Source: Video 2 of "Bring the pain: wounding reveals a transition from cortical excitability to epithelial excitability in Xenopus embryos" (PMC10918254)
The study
The authors use a laser to wound cells in living Xenopus laevis embryos at different stages, from just after fertilization to gastrula, and film how the cell cortex (the plasma membrane and the cytoplasm just beneath it) responds. Earlier work had shown that the cortex of early embryos carries travelling waves of F-actin assembly and disassembly, seen as mobile, irregular patches.

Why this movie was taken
It belongs to the wounding experiments on early embryos (2 to 32 cells) and corresponds to Figure 2, the surface of one blastomere before and after a laser wound. Single greyscale panel, confocal time-lapse; brighter means more F-actin, reported by a fluorescent UtrCH probe made from injected mRNA (eGFP or mCherry version not stated for this movie). Movie width 75 µm. Frame interval and moment of wounding are not given; no clock is visible in the frames supplied. The green strip at the right edge is not explained.

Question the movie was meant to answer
What does cortical F-actin, including its waves, do near and away from a laser wound?

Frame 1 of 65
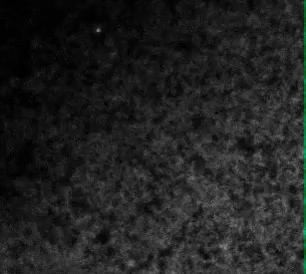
The cortex of one early blastomere, a thin layer of F-actin under the plasma membrane, is seen here face-on. UtrCH, the actin-binding domain of utrophin, binds filaments, so its signal reports where F-actin has accumulated. In other work on these embryos, the cortex behaves as an excitable medium: active Rho promotes actin assembly, and F-actin then helps bring in inhibitors of Rho, so assembly and disassembly travel as waves. In frog oocytes, a laser wound lets in calcium, and concentric zones of active Rho and Cdc42 then build a ring of F-actin and myosin-2 that closes around the hole. The wound here will test how a local repair response and the cortex's own waves affect each other, near the damage and farther away.

At this moment the cortex looks intact and at rest from injury: no hole or actin ring is visible. F-actin forms a mottled mesh of irregular patches a few micrometres across, separated by poorer gaps, as expected if neighbouring regions are at different phases of assembly; one frame cannot show whether they travel. The fainter signal toward one corner probably reflects the curved cell surface leaving the focal plane rather than less actin. The isolated bright spot there is unidentified, perhaps a small actin cluster.

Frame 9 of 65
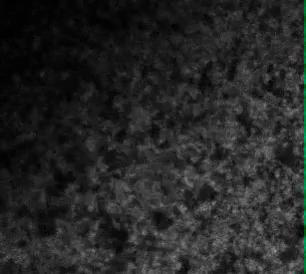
The cortex is still unwounded and is remodelling its F-actin everywhere at once. Dark gaps and richer patches can be matched between neighbouring frames, but within a few frames most have filled in, dispersed or been replaced. The turnover is rhythmic: the pattern loses its resemblance to the starting one within about four recording intervals, then regains part of it after six or seven. Each place therefore tends to assemble, lose and reassemble F-actin on a cycle, as expected of an excitable cortex, though I cannot follow one front far enough to call it a travelling wave.

At the end of the interval the swing between full and empty starts to grow. At frame 9 more of the surface is strongly F-actin-poor and some patches have short curved bright edges, while the typical patch width stays the same. Probably assembly and inhibition have each become stronger; in these embryos wave strength is known to vary with the cell cycle, which is not marked here. The gaps are scattered and no actin ring surrounds any of them, so they do not look like a wound.

The isolated bright spot fades by about frame 5, so it was either a short-lived cluster or something that left the focal plane.

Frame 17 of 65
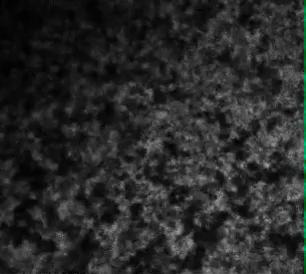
The unwounded cortex is deepening its cycle: areas between F-actin patches empty further while the patches themselves grow relatively richer. The gain I described at frame 9 was patchy, and the region with the finest, most even mesh stays fine at frame 10. From frame 12 that region breaks up too, and by frame 17 gaps several micrometres wide join into branching channels across much of the visible cortex; strongly poor ground roughly doubles, from about 6 to 12% of the well-lit surface. The characteristic patch width does not increase, so this is a stronger swing between full and empty rather than a change to a coarser pattern. Image sharpness stays similar, which makes a focus change a weaker explanation.

The gaps are not fixed holes. A large one in the late-changing region persists from frame 12 to 13, then actin-rich mesh occupies its place by frame 14. Probably more Rho-driven assembly followed by stronger actin-dependent inhibition widens the swing; a cell-cycle change could set this off, but no cell-cycle marker is shown. I still cannot follow one continuous front, and no gap has a repair ring around it.

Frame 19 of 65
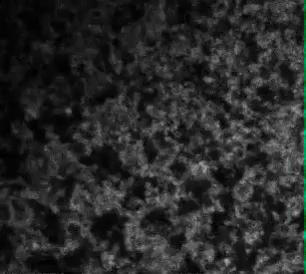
The cortex continues its local cycles of assembly and disassembly at full strength. From frame 17 to 18 most patches persist: one large actin-poor gap widens while the rich clump beside it stays, and a patch near the dim side gains a clear, curved edge. By frame 19 few patches or gaps can be matched. These two steps probably span different times: the degree of change falls into just two classes, as if the second step were about twice as long as the first. With a local cycle of only seven or eight recording intervals, two intervals are about a quarter of a cycle, enough to change most of the pattern. The field does not shift as a whole, so the change is turnover and needs no pause or cell movement.

Several patches at frame 19 are hollow, with F-actin-rich rims around poorer centres. These could be waves spreading outward while actin disassembles behind them, but one frame shows no motion. Several similar rims and gaps are scattered about and none stands out as a repair ring, so no wound is evident.

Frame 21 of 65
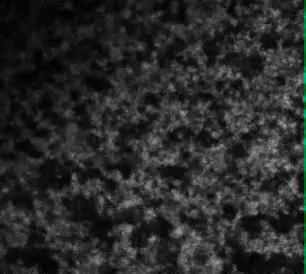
The cortex keeps cycling its F-actin locally, and both halves of the cycle are visible. At frame 20 an actin-poor gap several micrometres long opens where a rich patch stood at frame 19. By frame 21 a small piece of mesh has appeared inside it, partly dividing it into two lobes. Meanwhile a new gap opens in the brighter half of the cell surface, farther from this one. Probably regions that have lost actin escape inhibition and reassemble, while full regions shut down.

Most hollow patches from frame 19 cannot be followed. One larger rounded patch with a poorer centre, clear at frame 20, persists at frame 21. It resembles an expanding wave with disassembly behind it, but I see no measurable outward movement.

Many broad gaps and patches can be matched from frame 20 to 21, as expected for a step that probably covers a single recording interval, a small part of the local cycle. The long gap lacks a continuous actin-rich border and starts refilling from within, so ordinary turnover explains it.

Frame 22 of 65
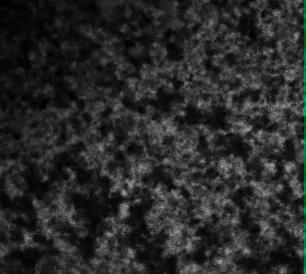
The unwounded cortex has moved on through a good part of its cycle since frame 21, a step that probably covers about two recording intervals. The two-lobed gap has largely refilled with mesh, and the rounded patch with a poorer centre no longer has a recognisable rim. Elsewhere, F-actin is lost: an elongated gap up to about 10 µm long occupies formerly rich mesh, while a smaller gap nearby appears to widen. This exchange fits local regions passing through assembly and inhibition out of phase, and total F-actin over the surface hardly changes even though its arrangement does.

Some broad poor channels near the dim side persist, but few patches can be matched, so the loss of the rounded patch cannot be read as a wave moving outward. The field as a whole does not shift. None of the new gaps has a continuous F-actin ring, so no wound response is evident.

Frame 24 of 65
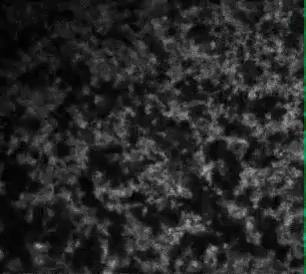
The cortex keeps exchanging F-actin between neighbouring regions, with gaps a little more extensive than at frame 22. Between frames 22 and 23, probably a single recording interval, the elongated gap and several rich clumps persist, while a new gap several micrometres wide opens from thinner mesh. By frame 24, after a longer step, most of these landmarks are gone, poor channels branch across much of the surface, and a curved gap roughly 10 µm long bends around a small island of F-actin. Strongly poor ground rises only from about 18 to 21% of the well-lit surface and mean F-actin falls about 5%, so this is a slightly deeper cycle, not a shutdown of assembly across the cortex. Probably local regions are simply passing into their inhibited phase at different times.

The curved gap has an F-actin-rich edge along part of its border, which could be a wave margin. That edge is broken and comparable gaps lie elsewhere, so ordinary turnover is the simpler explanation and no wound is evident.

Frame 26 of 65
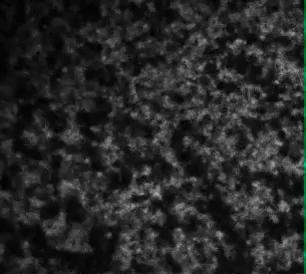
The cortex turns its F-actin pattern over again without much change in the total. By frame 25 the curved gap and its island cannot be found, and new poor channels have opened nearby, the longest about 20 µm; that gap's disappearance without a closing ring argues against a wound edge. Mean F-actin changes by only a few per cent, so losses and gains nearly balance.

The next step, probably a single recording interval, is mostly one of refilling. By frame 26 the long channel is narrower and fainter mesh occupies its far end, small F-actin islands interrupt the gap beside it, and mesh splits another broad gap near the dim side, bringing strongly poor ground from about 23 to 21%. The rich strip and clumps bordering these gaps largely persist. Refilling both at edges and from isolated islands suggests that assembly restarts locally as inhibition decays, not only by an advancing front.

No wound is evident.

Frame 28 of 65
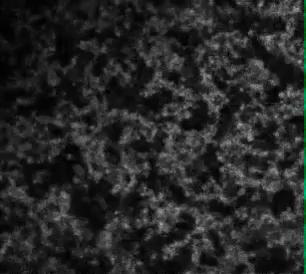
The cortex continues its local cycles, and total F-actin stays almost constant while places exchange phase. By frame 27, after a longer step, the long channel and its bordering strip cannot be matched, and a finer mesh covers much of the surface.

Frame 28 follows after a single recording interval and shows how gaps grow. A small oval gap enlarges into a curved one about 6 µm across, the narrow slit beside it lengthens and darkens, and a channel in the brighter half widens. A rich clump persists while a new gap opens next to it. Another gap does the opposite, narrowing as mesh occupies one side. F-actin loss thus spreads from existing gaps into neighbouring mesh and also starts at new sites, probably as assembly stops and filaments are disassembled locally.

The curved gap has mesh on several sides, but no continuous, thickened F-actin ring, and nearby gaps look similar, so I see no wound response.

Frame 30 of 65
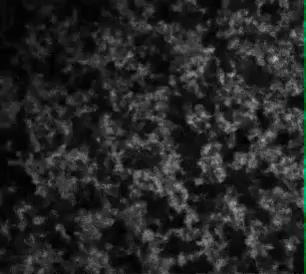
The cortex replaces most of its F-actin pattern twice, because each of these steps covers two recording intervals, about a quarter of the local cycle. That cycle is now clear: F-actin at one place tends to be at the opposite extreme after about four intervals and to recur after about eight. By frame 29 the curved gap and the slit beside it are gone, and fine mesh covers most of the middle of the field. Narrow F-actin strips up to about 10 µm long border the remaining gaps; these may be wave margins, but I cannot follow them onward.

By frame 30 wide channels have opened through that mesh, isolating dense clumps, one roughly 6 by 10 µm. Because the clumps stay rich while their surroundings empty, neighbouring domains are probably in opposite phases of Rho-driven assembly and actin-dependent inhibition. The total area of poor ground hardly changes and the field does not shift, so this is an exchange between neighbours.

One oval gap, about 9 µm long, has mesh around most of its edge. That border is uneven and no richer than other clumps, and a similar gap lies in the brighter half, so it is not a wound response.

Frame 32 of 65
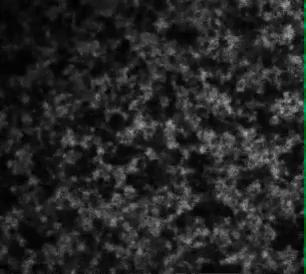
The cortex keeps cycling its F-actin. Frame 31 follows after one recording interval, and most dense clumps persist, while faint mesh narrows the oval gap I described at frame 30. One large clump loses F-actin at one end, where a new gap opens, so disassembly can eat into a clump while the rest holds. By frame 32, two intervals later, few of these clumps can be matched, and F-actin lies in smaller patches across much of the surface, as expected once local regions have moved about a quarter-cycle further.

A nearly round gap about 4 µm across now stands out, bordered along part of its edge by a thin, curved F-actin rim. A small irregular gap lay near this site at frame 31, so it grew from the ordinary pattern. The rim is incomplete and no brighter than neighbouring clumps, and mesh around it is neither enriched nor drawn toward it. A hollow patch, with assembly at its edge and disassembly inside, is therefore the better reading than a wound.

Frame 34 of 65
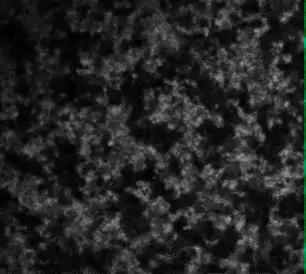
The cortex again passes through part of its local cycle, and the round gap behaves like an ordinary one. At frame 33, one recording interval later, it is still there, but its partial rim has neither thickened nor closed into a ring. By frame 34, after two more intervals, F-actin mesh and a rich clump occupy the site. Refilling without a contracting ring fits a short-lived hollow patch overtaken by new assembly.

Elsewhere in the first step, a broad gap and the dense clump nearest the brighter edge persist, while a new gap opens nearby in formerly rich mesh. By frame 34 the broad gap has largely refilled, and wide poor channels partly surround a large F-actin-rich domain about 18 by 12 µm. Probably larger neighbouring regions are now in opposite phases of assembly and inhibition. The fuller change in the second step needs no position or focus shift, since the field stays in register and the step is twice as long.

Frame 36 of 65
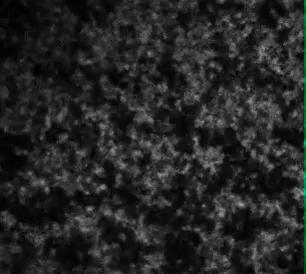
The cortex exchanges much of its F-actin pattern over two recording intervals, then changes more modestly over one. By frame 35 the large rich domain I described at frame 34 is no longer distinct, and mesh has filled much of the channel system around it.

In the shorter step a dense strip, the gap beside it and a compact clump across that gap all persist, and the clump looks more solid. In the brighter half nearby, thin mesh disperses into scattered small spots, leaving a poor region over 10 µm across; a neighbouring clump loses one side but keeps the other. Neighbouring regions are thus holding or gaining F-actin while others lose it, probably because assembly and actin-dependent inhibition are out of phase.

A small rounded feature, about 4 µm across and with a poorer zone inside, persists through this step. It neither brightens nor closes visibly, so a hollow actin patch is more likely than a wound.

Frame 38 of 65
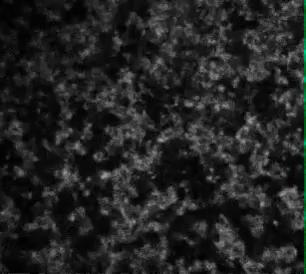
The cortex keeps cycling at nearly its strongest contrast so far, with rich domains set apart by wide gaps. By frame 37, two recording intervals on, the dense strip and compact clump I described at frame 36 can no longer be matched.

Frame 38 follows after one interval. A region beside a persistent F-actin strip loses most of its faint mesh, leaving a gap roughly 11 by 13 µm with a few small spots inside. Near the brighter edge, an elongated clump and its neighbour stay rich while the thin mesh around them clears. Sparse mesh is thus lost while dense clumps hold, probably because filaments keep disassembling where Rho-driven assembly has already shut off. Mean F-actin over the surface falls only a few per cent, continuing a slow decline since about frame 21; bleaching could contribute.

The large gap has a curved, F-actin-rich border along part of its edge, but it grew out of an already thin area, its border is broken and no richer than nearby clumps, and nothing is drawn toward it. Ordinary disassembly explains it.

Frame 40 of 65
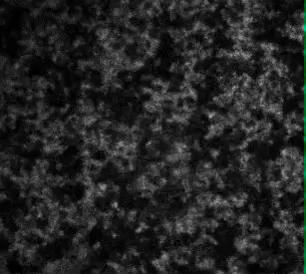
The blastomere has been wounded: by frame 39 a patch of cortex near the middle, about 5–6 µm across, has stopped taking part in the F-actin cycle. Its signal drops by about a third from its value just before, and a short bright streak lies inside it. At frame 40, two recording intervals later, the streak and the faint texture around it are still in place, whereas elsewhere most of the pattern has been exchanged, as before. A site that suddenly becomes fixed while its surroundings keep cycling is best read as cortex killed or cross-linked by the laser, between frames 38 and 39.

The repair response has not yet visibly begun. F-actin patches adjoin the damaged spot at frame 40, but they form no ring, and the surrounding cortex has not moved measurably toward it. A delay fits other cells, in which calcium entering through the torn membrane must first switch on the Rho-family GTPases that direct actin assembly [PMC6223217].

Elsewhere assembly and disassembly continue at the same strength. The large gap of frame 38 is broken up by mesh at frame 39 and largely covered by thin F-actin at frame 40, while a broad rich band toward the brighter edge thins, as in earlier cycles.

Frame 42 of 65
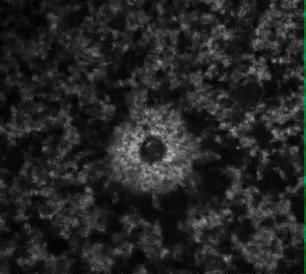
The blastomere is now mounting its wound response: F-actin accumulates in a continuous collar around a round hole about 6–7 µm across. At frame 41 the hole is distinct, with rich mesh on several sides. By frame 42 the collar is complete, roughly 7 µm wide and richer than any distant patch, and F-actin signal within about 10 µm of the wound centre has more than doubled since frame 40. Probably calcium entry has activated Rho and Cdc42 around the damage, though neither is labelled. The streak stays in place inside the hole while the mesh around it changes, which fits fixed, damaged cortex there.

The hole has barely narrowed, yet the cortex outside is already moving: patches from about 7 to 20 µm away shift roughly 1 µm toward the wound between frames 41 and 42. F-actin is also depleted outside the collar, in an uneven belt that begins as separate gaps at frame 41 and falls to about two-thirds of the distant level. Inward flow that carries cortex into the collar could help empty the belt, but flow alone would not stop new patches from assembling there, so local suppression of the cycle is probably needed too.

Farther away, patches keep rearranging, so the cortex's own cycle continues there.

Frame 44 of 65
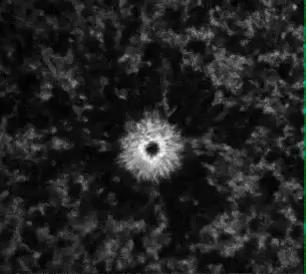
The blastomere is now closing its wound: the hole narrows from about 6–7 µm to about 6 µm by frame 43, then to under 4 µm at frame 44. The whole collar draws inward too, from roughly 21 to 16 µm across. By frame 44 a brighter inner band hugs the hole and the outer collar is combed into radial streaks. F-actin within 10 µm of the wound stops increasing after frame 43 although the collar's peak keeps rising, so from here compaction accounts for much of the brightening. In frog oocytes such cortical flow is driven by myosin-2, but a wound can still close without it as the actin ring treadmills inward [PMC6223217]; neither is labelled here.

The surrounding waves freeze and are dragged in. Between frames 43 and 44, two recording intervals in which the unwounded cortex would exchange most of its pattern, patches out to roughly 15–20 µm keep their shapes while sliding about 2 µm toward the wound. The F-actin-poor belt deepens to under half the distant level, with hardly any new patches appearing in the space the flow vacates. The cortex near the wound has therefore stopped cycling, not merely moved. The streak inside the hole is no longer visible. Farther out, patches keep rearranging, though the flow reaches them weakly.

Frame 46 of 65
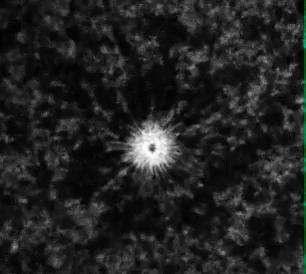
The blastomere keeps drawing its wound shut, but the last part closes more slowly: the hole shrinks from under 4 µm to about 2 µm by frame 45, two recording intervals on, then to a little under 2 µm one interval later. Even allowing for the spacing, closure per interval falls from about 1 µm early on to about half that. The collar compacts to about 10–13 µm across, and its separate bright inner band merges into a dense F-actin core. Total F-actin around the wound is flat or slightly falling, so the rising density comes mainly from compaction. The hole's centre is also less dark, from sparse new F-actin or blur from the collar.

Surrounding cortex is increasingly drawn into line with the wound. Fine spikes fringe the collar, and several strands in the F-actin-poor belt, some nearly 10 µm long, point toward it. They lie where frozen patches are sliding inward, still by about 1–2 µm between frames 44 and 45 but only about half a micrometre by frame 46, so they are probably those patches stretched along the direction of pull rather than newly built cables. The belt is still at about half the distant level, with only faint mesh reappearing. Beyond about 20 µm, patches still cycle.

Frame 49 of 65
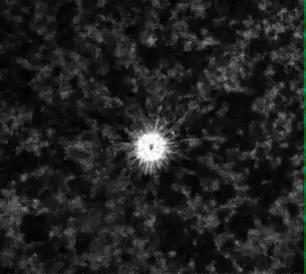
The blastomere is finishing closure and compacting its actin core, while the cortex around it starts to cycle again. The dense core shrinks from about 10 µm across to between 8 and 9 µm and the hole from about 2 µm to a small slot of 1 µm or so; glare from the core may make the hole look smaller, and the brightest part is clipped, which exaggerates its evenness. Total F-actin around the wound falls slightly, so packing, not further net assembly, keeps the core dense. Probably contraction continues but the packed F-actin resists the last of the closure.

The core has a sharp border with its fringe of radial spikes, and inward flow of the nearby cortex slows to about half a micrometre per long step. The long strands of frame 46 fade by frame 47–48, and by frame 49 others, over 10 µm out, point at the wound. They are therefore not lasting cables; probably whatever F-actin is present is drawn into line by the remaining tension.

Mesh reoccupies much of one side of the poor belt by frame 48, while a broad gap opens on another side and then partly refills. The belt climbs from about half to over three-quarters of the distant level, and its patches now change about as quickly as those farther away, so the wave-free state near the wound was temporary.

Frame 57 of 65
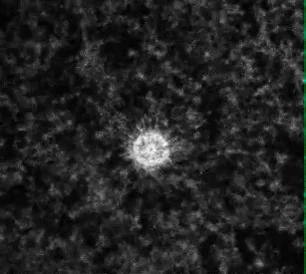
The blastomere has moved from contracting its wound to remodelling the plug of F-actin over it. The core stops shrinking at about 8 µm and relaxes to roughly 9–10 µm, while the hole dwindles to a dot and is barely detectable within a small central F-actin cluster by frame 57. F-actin first becomes speckled around the centre by frame 52; by frame 57 the interior is a dimmer mesh inside a richer rim. Probably contractility is falling and disassembly outpaces assembly inside, although earlier saturation could have hidden some of this texture.

Radial pull also seems to ease: a long strand still points at the wound at frames 52–53, but only short, uneven spikes remain by frame 57. Patchy mesh now reaches close to the plug, so the poor belt has largely refilled, consistent with local suppression lifting. Farther out, gaps keep opening and filling, but the pattern becomes finer and more even by frames 56–57, suggesting weaker or less synchronised cycling; wounding or the cell cycle could be responsible.

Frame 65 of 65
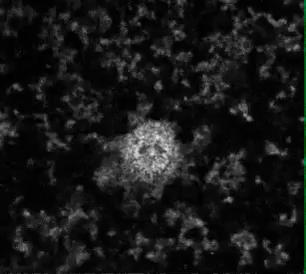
The blastomere is now loosening its wound plug while the surrounding cortex loses much of its F-actin. Little changes up to frame 58; then the rich rim breaks into speckles by frame 60, and the plug spreads from about 9 µm to roughly 14 µm across by frame 65, ending as a dimmer, more even mesh. The spikes become part of this short, tangled outer mesh by frame 64. Patches just outside the plug now move outward, by nearly 1 µm between frames 61 and 62 and less in other steps, reversing the earlier flow. Probably contractility drops and packed cortex relaxes outward, though new assembly at the edge could also widen the plug.

The small central cluster persists. Two poor pockets beside it, each about 1 µm wide, probably reflect local disassembly rather than reopening, since no new collar forms around them.

Away from the wound, from frame 62 the mesh breaks into isolated clumps separated by wide gaps. This is a net loss as well as a stronger pattern: mean F-actin in the distant cortex falls by about a third between frames 61 and 65, while patch edges stay sharp, so defocus is unlikely. A cell-cycle change could explain it. The plug holds its total F-actin while nearby cortex empties, so it is not simply following the wider cycle.

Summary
The cortex of this blastomere builds and dismantles F-actin in a local rhythm, and a wound stops that rhythm nearby while repair draws the stalled cortex inward. Before wounding, contrast between rich patches and poor gaps deepened from frame 9 at nearly constant patch width, and patches and gaps kept exchanging places, recurring after about seven or eight recording intervals. In other work, Rho-driven assembly followed by actin-dependent inhibition produces such cycles. Between frames 38 and 39 the laser fixed a spot 5–6 µm across, marked by a streak. A hole was distinct at frame 41 and a collar complete at frame 42 around a 6–7 µm hole. Over frames 42–46 the hole narrowed to about 2 µm as the collar drew in; F-actin near the wound stopped rising after frame 43, so later brightening was mostly compaction. The core was 8–9 µm across by frame 49 and the hole barely detectable by frame 57. By frame 65 the plug had loosened to about 14 µm while distant cortex lost about a third of its F-actin.

From frame 28, frames are one or two recording intervals apart in a regular order, as a companion movie of this cell shows; earlier frames seem to follow suit. Large and small changes between frames therefore partly reflect spacing. The interval in seconds is unknown. Sizes assume the stated 75 µm width; the width stated for the companion would make them about 2.5 times larger.

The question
The movie answers most of this. At the wound, F-actin assembles into a collar that draws inward and closes the hole (frames 41–49), then becomes a plug that is remodelled and spreads (frames 52–65). Just outside, out to roughly 15–20 µm, patches stop cycling, keep their shapes and slide toward the wound, by about 2 µm between frames 43 and 44. Hardly any new patches form behind them, so a belt falls to under half the distant F-actin level. Flow slows by frame 46; patches cycle again and the belt recovers to over three-quarters by frame 49. Beyond about 20 µm the flow is felt weakly and the rhythm continues. Whether the late changes in distant patterning (frames 56–65) follow from the wound is unclear, since contrast also varied before it. I could not follow individual fronts, so wave speed and direction remain unmeasured.

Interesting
1. Waves near the wound freeze instead of only being displaced (frames 43–46). Rho activity may be drawn to the collar or inhibited outside it, or tension may stabilise existing filaments. I am confident of the freezing, not its cause. Imaging Rho and Cdc42 reporters, and blocking myosin-2, would separate signalling from pulling. In frog oocytes wounds can still close without myosin-2 activity [PMC6223217], so this test is feasible.

2. The healed plug expands and keeps its F-actin while nearby cortex empties (frames 60–65). Repair may leave a domain that escapes the wider cycle, through lasting Rho or Cdc42 activity or stable filaments. In the companion movie a second wound stretches this plug toward itself, so it remains mechanically joined to the cortex. Photobleaching labelled actin would test filament stability.

3. Pattern contrast rises across the field before wounding (frames 9–39), and again with net F-actin loss after it (frames 62–65). The cell cycle may tune wave strength independently of repair; I am only moderately sure. Imaging unwounded controls with a cell-cycle marker, then wounding at set phases, would test it.

